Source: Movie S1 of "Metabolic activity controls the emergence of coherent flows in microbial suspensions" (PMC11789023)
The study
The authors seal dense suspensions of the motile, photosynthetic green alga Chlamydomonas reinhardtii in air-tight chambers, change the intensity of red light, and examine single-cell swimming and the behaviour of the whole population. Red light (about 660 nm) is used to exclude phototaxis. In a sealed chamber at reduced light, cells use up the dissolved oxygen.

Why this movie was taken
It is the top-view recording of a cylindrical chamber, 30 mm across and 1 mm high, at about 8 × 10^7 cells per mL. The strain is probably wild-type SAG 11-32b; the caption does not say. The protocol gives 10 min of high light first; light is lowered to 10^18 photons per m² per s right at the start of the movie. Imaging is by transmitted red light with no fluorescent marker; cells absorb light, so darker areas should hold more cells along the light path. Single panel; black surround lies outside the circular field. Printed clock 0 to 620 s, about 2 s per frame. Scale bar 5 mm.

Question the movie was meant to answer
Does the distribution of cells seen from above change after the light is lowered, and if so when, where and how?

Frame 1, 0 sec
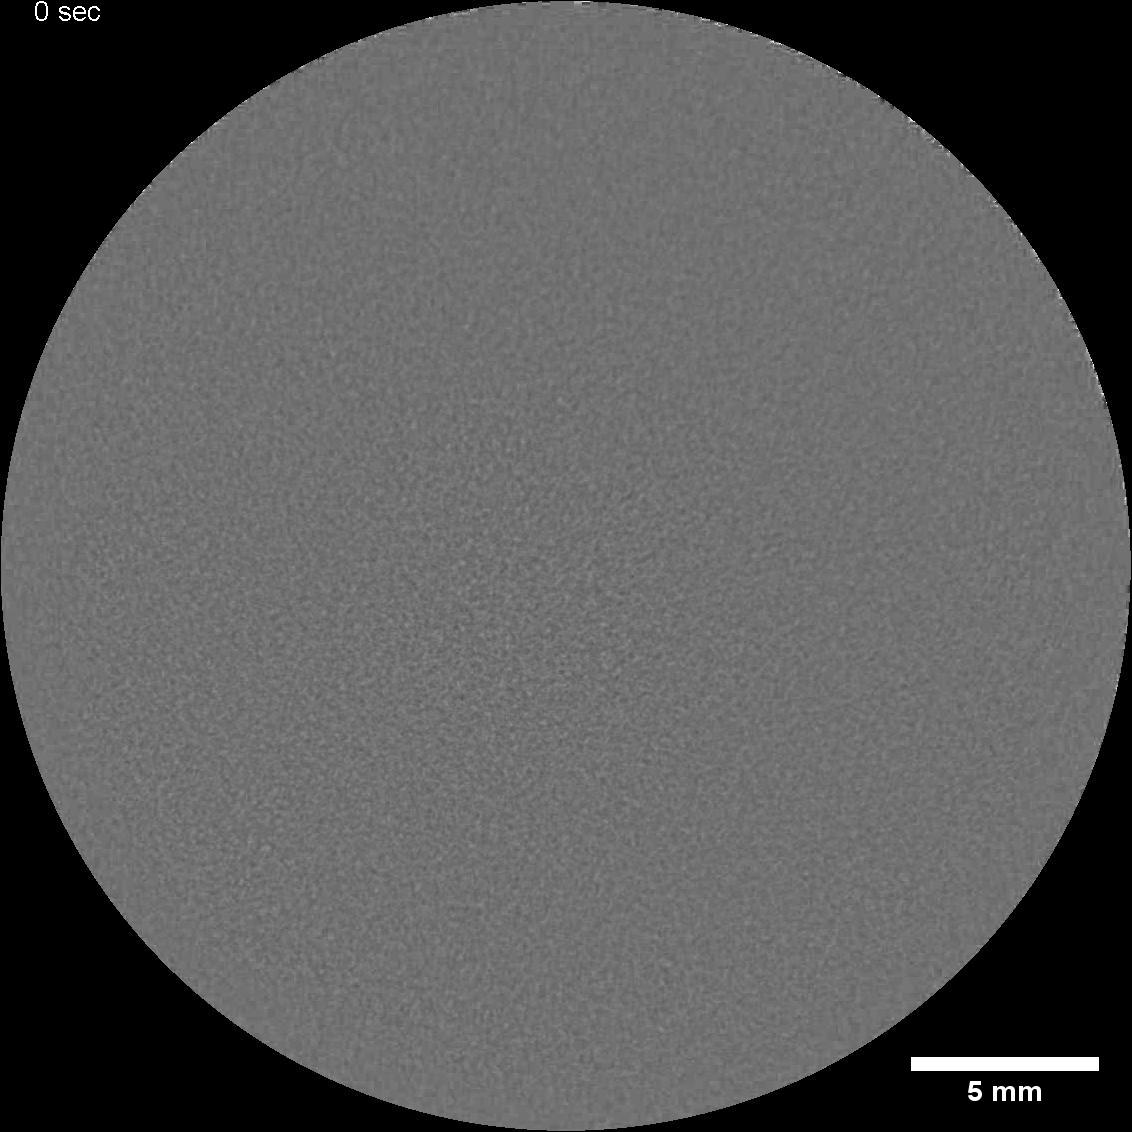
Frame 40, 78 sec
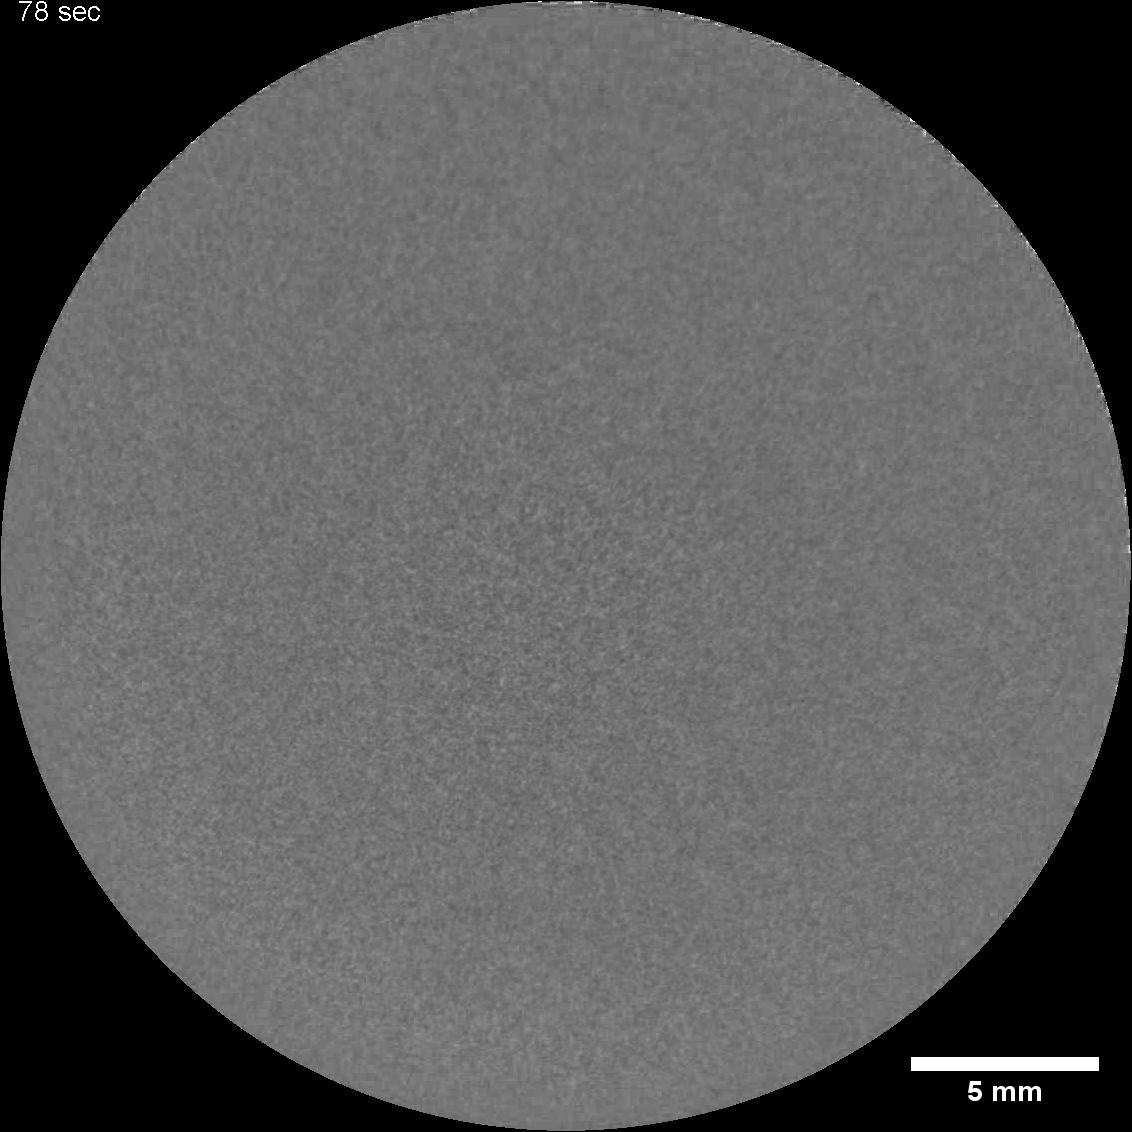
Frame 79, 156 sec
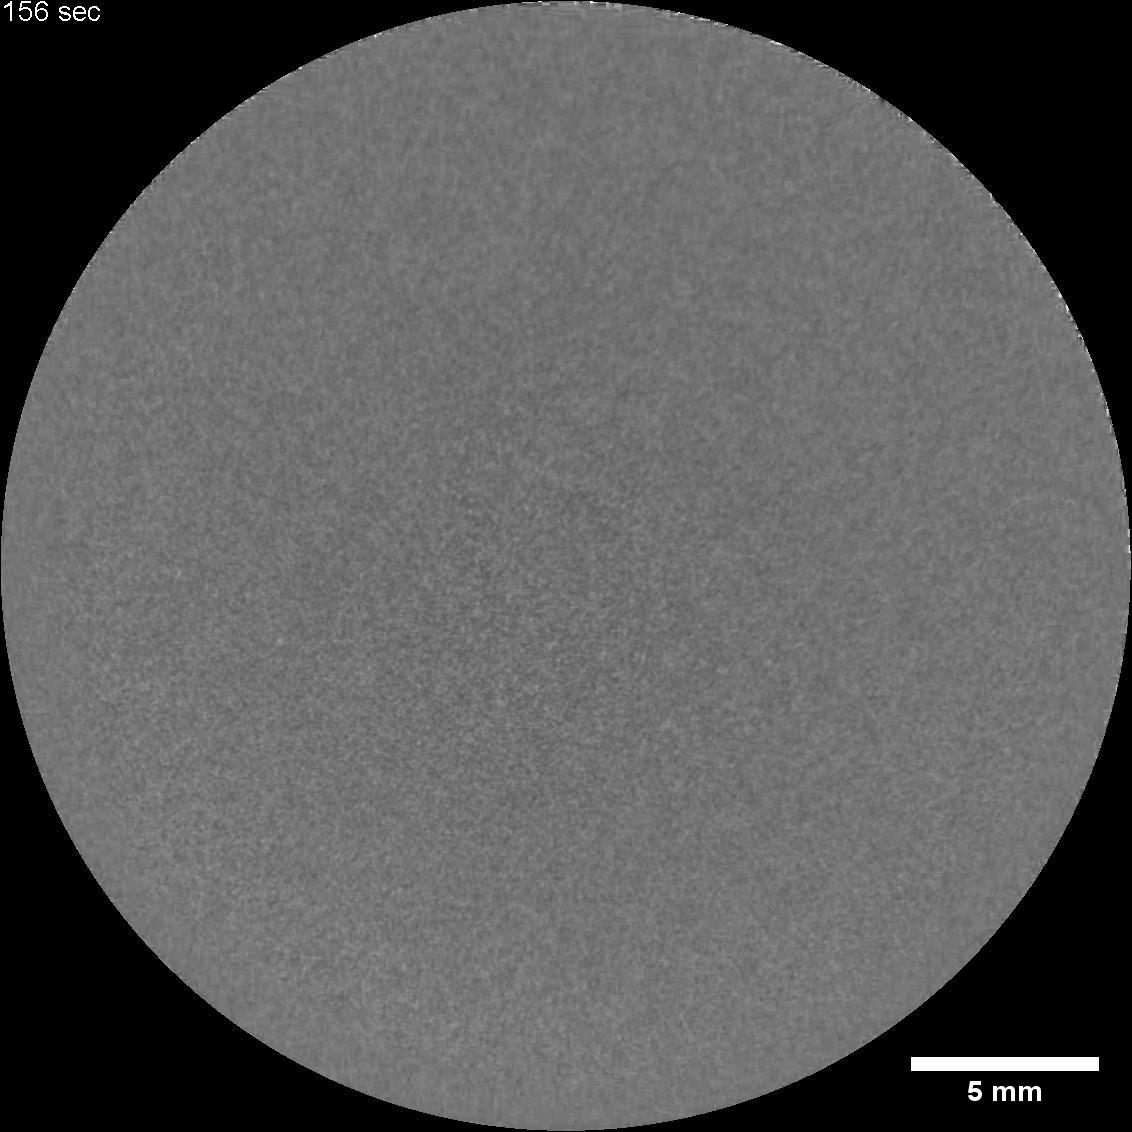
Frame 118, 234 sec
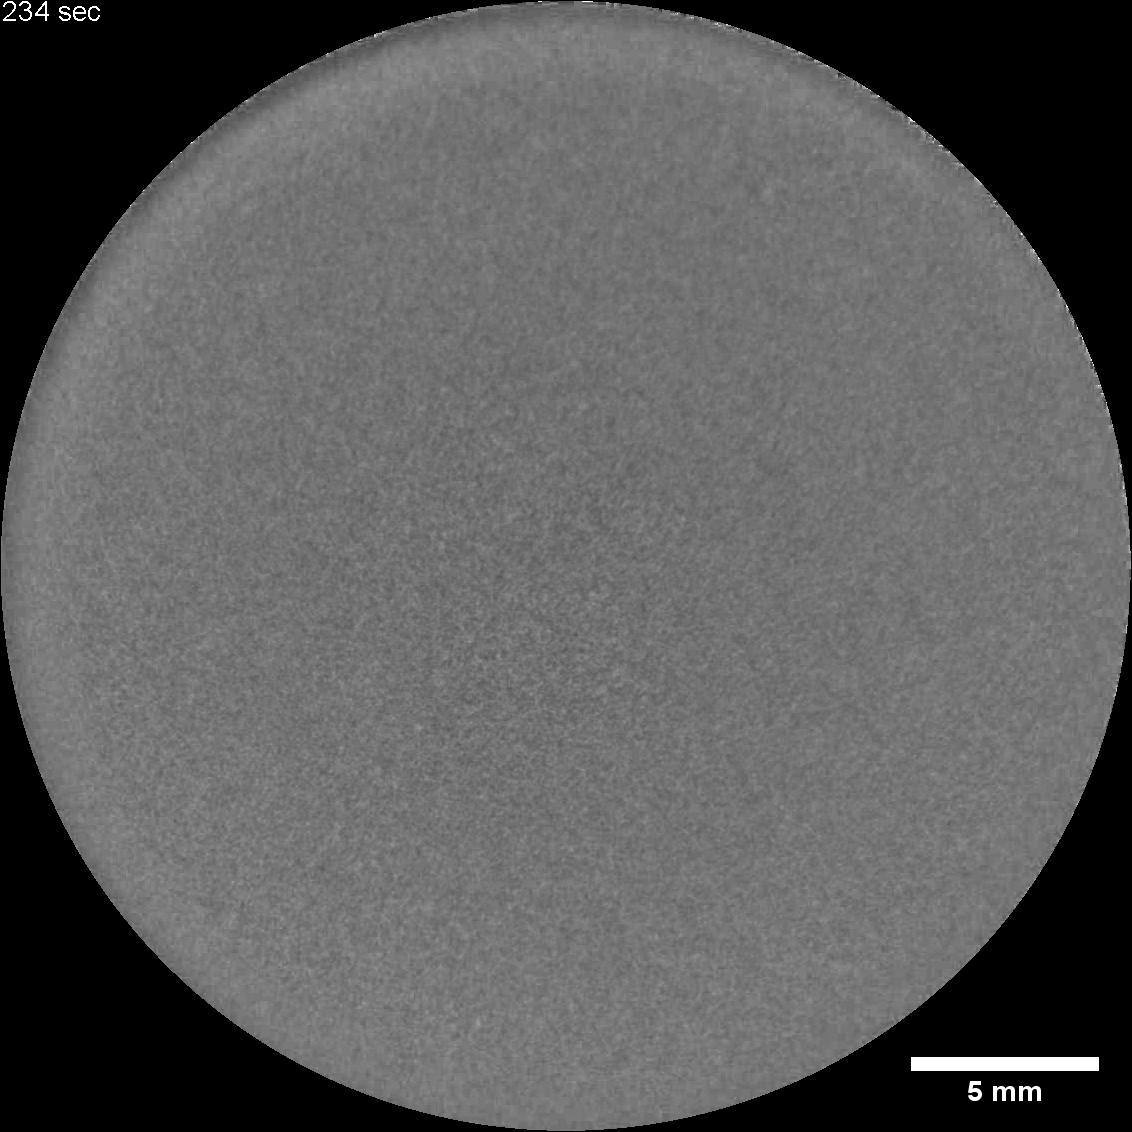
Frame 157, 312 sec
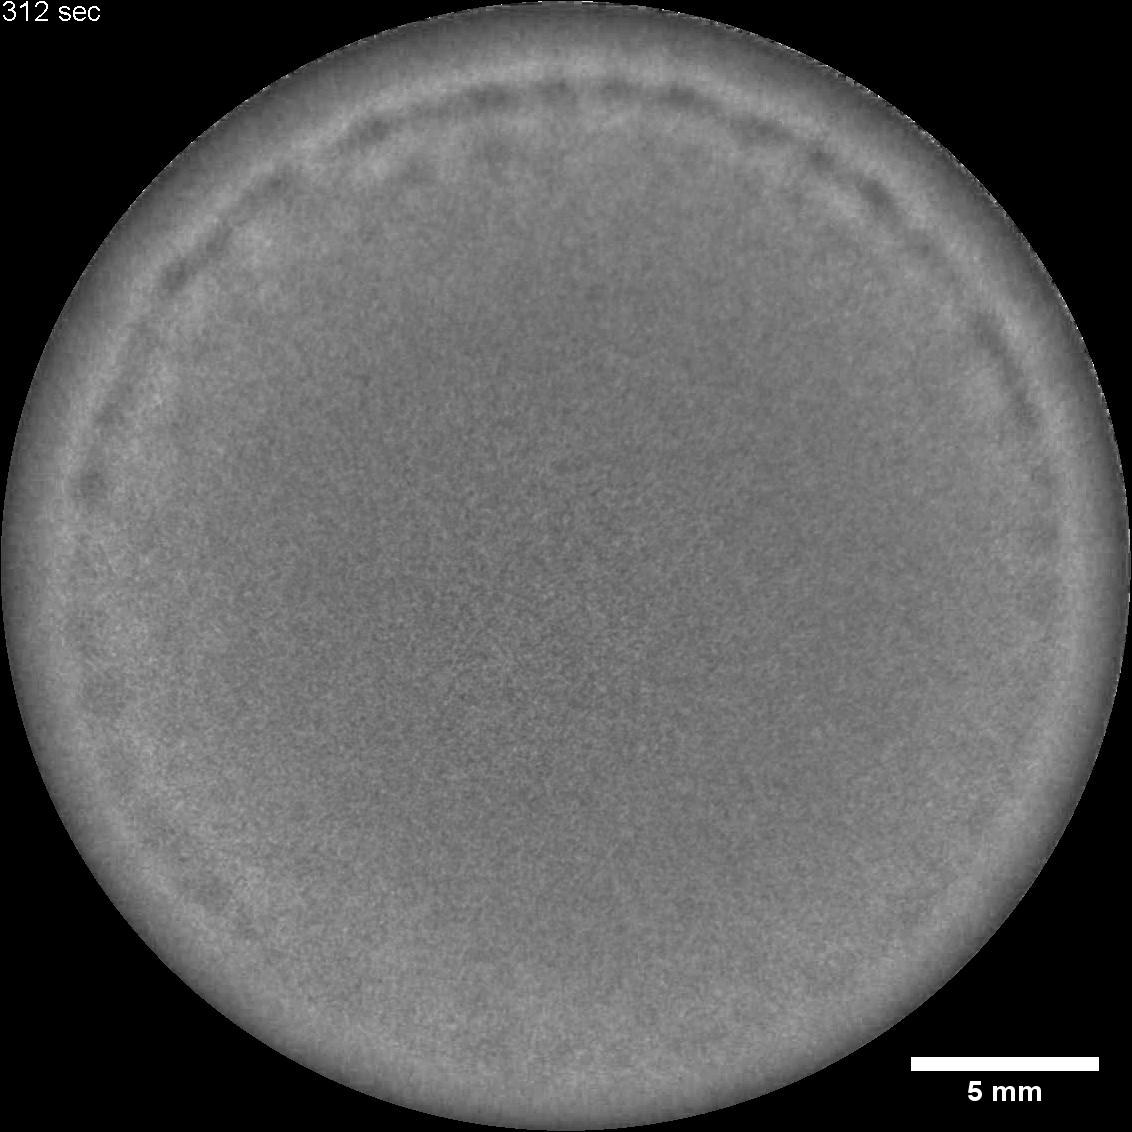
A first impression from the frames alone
A crowd with no pattern for more than three minutes reorganises itself into a chamber-wide array of dense clumps. Frames: the cells stay patternless through at least 156 s after dimming. Rearrangement begins at about 216 to 220 s, and clumps 1.5 to 2 mm apart fill the chamber by about 460 s with no further change in light. Established: in thin sealed chambers of this alga, lack of oxygen slows swimming, whereas dim light with oxygen does not (PMC8633776). Inference: dimming starts a metabolic countdown, and the population crosses a threshold when stored oxygen runs out. Reduced motility may then turn a stable suspension into a convecting one. That is unusual, because bioconvection is normally linked to vigorous upward swimming.

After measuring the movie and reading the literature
Dimmed algae stay even, then suddenly form clumps
In one recording, a sealed layer of swimming algae looks unchanged for about three and a half minutes after the light is lowered and then fills, from the rim inward, with stationary dense clumps; the source paper itself reports this and attributes it to oxygen running out and the cells slowing.

What could not be tested comes first. No movie records oxygen, or cell speed together with the pattern; none shows constant bright light or an oxygen supply; density and the bright period were not varied. The cause is therefore not testable from these pixels, and the one comparison possible, with Movie S2, goes against a simple oxygen countdown.

The observation itself holds, in the one top-view movie. After dimming, texture at the clump scale stays at its noise level until after 260 s. The final array leaves no imprint in the inner half before 270 s, and only a weak one in the outer part from 170-230 s. The frames seem normalised to the start, so "no pattern" means no change since dimming.

The change is not simultaneous. The rim brightens at 210-238 s in all four sectors. A cleared band runs inward at 0.078 mm/s, clumps appear behind it from about 280 s, and the centre passes detection only at 358 s. By 450 s the chamber is full, and about 160 clumps, 1.5-2 mm apart, then stay put.

The proposed biology is the authors' own. Without oxygen, dim light halves swimming speed; with oxygen it does not. Fast upward swimming stabilises a shallow top-heavy layer, and slowing lowers the critical Rayleigh number. The paper states that oxygen must be consumed first, reports onset at 220 +/- 60 s in 64 repetitions, describes the edge-to-centre advance, and plots the flat-then-exponential course. That slowing can start convection is its headline.

The countdown is the weaker part. The side-view movie repeats the edge-first plumes (1 of 1) but not the delay (0 of 1): change begins at about 15-30 s and reaches the centre at about 120 s. It has the same stated density and more light, at a level where sealed cells swim nearly as fast as in air. The supplement calls onset independent of chamber type but plots only top-view chambers. Depth, shape, light and prior oxygen all differ, so this does not refute oxygen depletion; it shows that store divided by respiration cannot be assumed to set the delay. Slow growth from the moment of dimming is unlikely at the centre but not excluded near the rim.

Closest earlier work opened is delayed, oxygen-driven slowing and aggregation of the same alga. Verdict: real, plausibly explained, already in the source paper; low interest.

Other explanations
1. Slow hydrodynamic growth already begun at dimming: about 10%. For: in the outer rings (r>8.6 mm) growth is slow (0.033-0.035 per s) and back-extrapolates to a variance of 0.0002-0.0005 squared grey levels at t=0, well under noise, so the extrapolation does not exclude it there; this corrects my first draft. Against: the inner 6.5 mm grows at 0.066-0.071 per s and extrapolates to about 10^-10, implausibly small for a seed given cell-number noise (inference), so growth there began late.
2. Wall-driven or thermal flow after lowering the lamp, in a steel ring, as trigger of the rim-first order: about 15%. For: both movies start at walls, S2 within 30 s. Against: S1 waits 210 s. No temperature data.
3. Low oxygen left after the bright period, or the 2 mm depth (Rayleigh number scales as h cubed, 8-fold), as the reason for S2's short delay: plausible, untested; compatible with the main explanation in S1.
4. Phototaxis: under 2%; red light, and blind mutants also switch.
5. Display or normalisation artefact: under 2% for the array; normalisation could only hide features present at t=0.

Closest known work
Nearest: PMC11789023 (opened), the source paper: same movie, same claim. Left over: a front speed (0.078 mm/s in S1) and the unexplained difference in delay between S1 and S2, each from single movies.
PMC8633776 (opened, passages): same alga with photosynthesis inhibited; speed declines slowly, then falls strongly in the centre after an onset of tens of seconds as oxygen is consumed, giving aggregation. Same delayed metabolic switch; differs in having sidewalls as an oxygen reservoir and no plumes.
PMC12806025 (opened, passages): B. subtilis in a closed PDMS chamber forms a plume lattice over about 1 h; needs chemotaxis to oxygen.
Not opened, openings only: PMC13014229 (phototactic bioconvection rolls), PMC10063821 (Euglena patterns under periodic light).

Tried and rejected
Hidden early pattern: not found in the inner half before 270 s; weak outer signal from 170-230 s. Splices and duplicates: none. A check returned nothing and was redone. A check used a wrong time axis for S2 (kept frames are every fifth) and a reference spanning a dark frame at about 3 s; redone. S2 front speed depends on the reference frame: left 0.098 or 0.099 mm/s, right 0.071 or 0.115; my earlier 0.09-0.14 by eye is withdrawn. My earlier statement that back-extrapolation excludes growth from t=0 is withdrawn for the outer rings. Field-edge values in the onset maps of a check are mask artefacts; a "negative" 206 s onset in the bottom sector is small drift. No respiration rate per cell was found, so no oxygen budget is claimed.

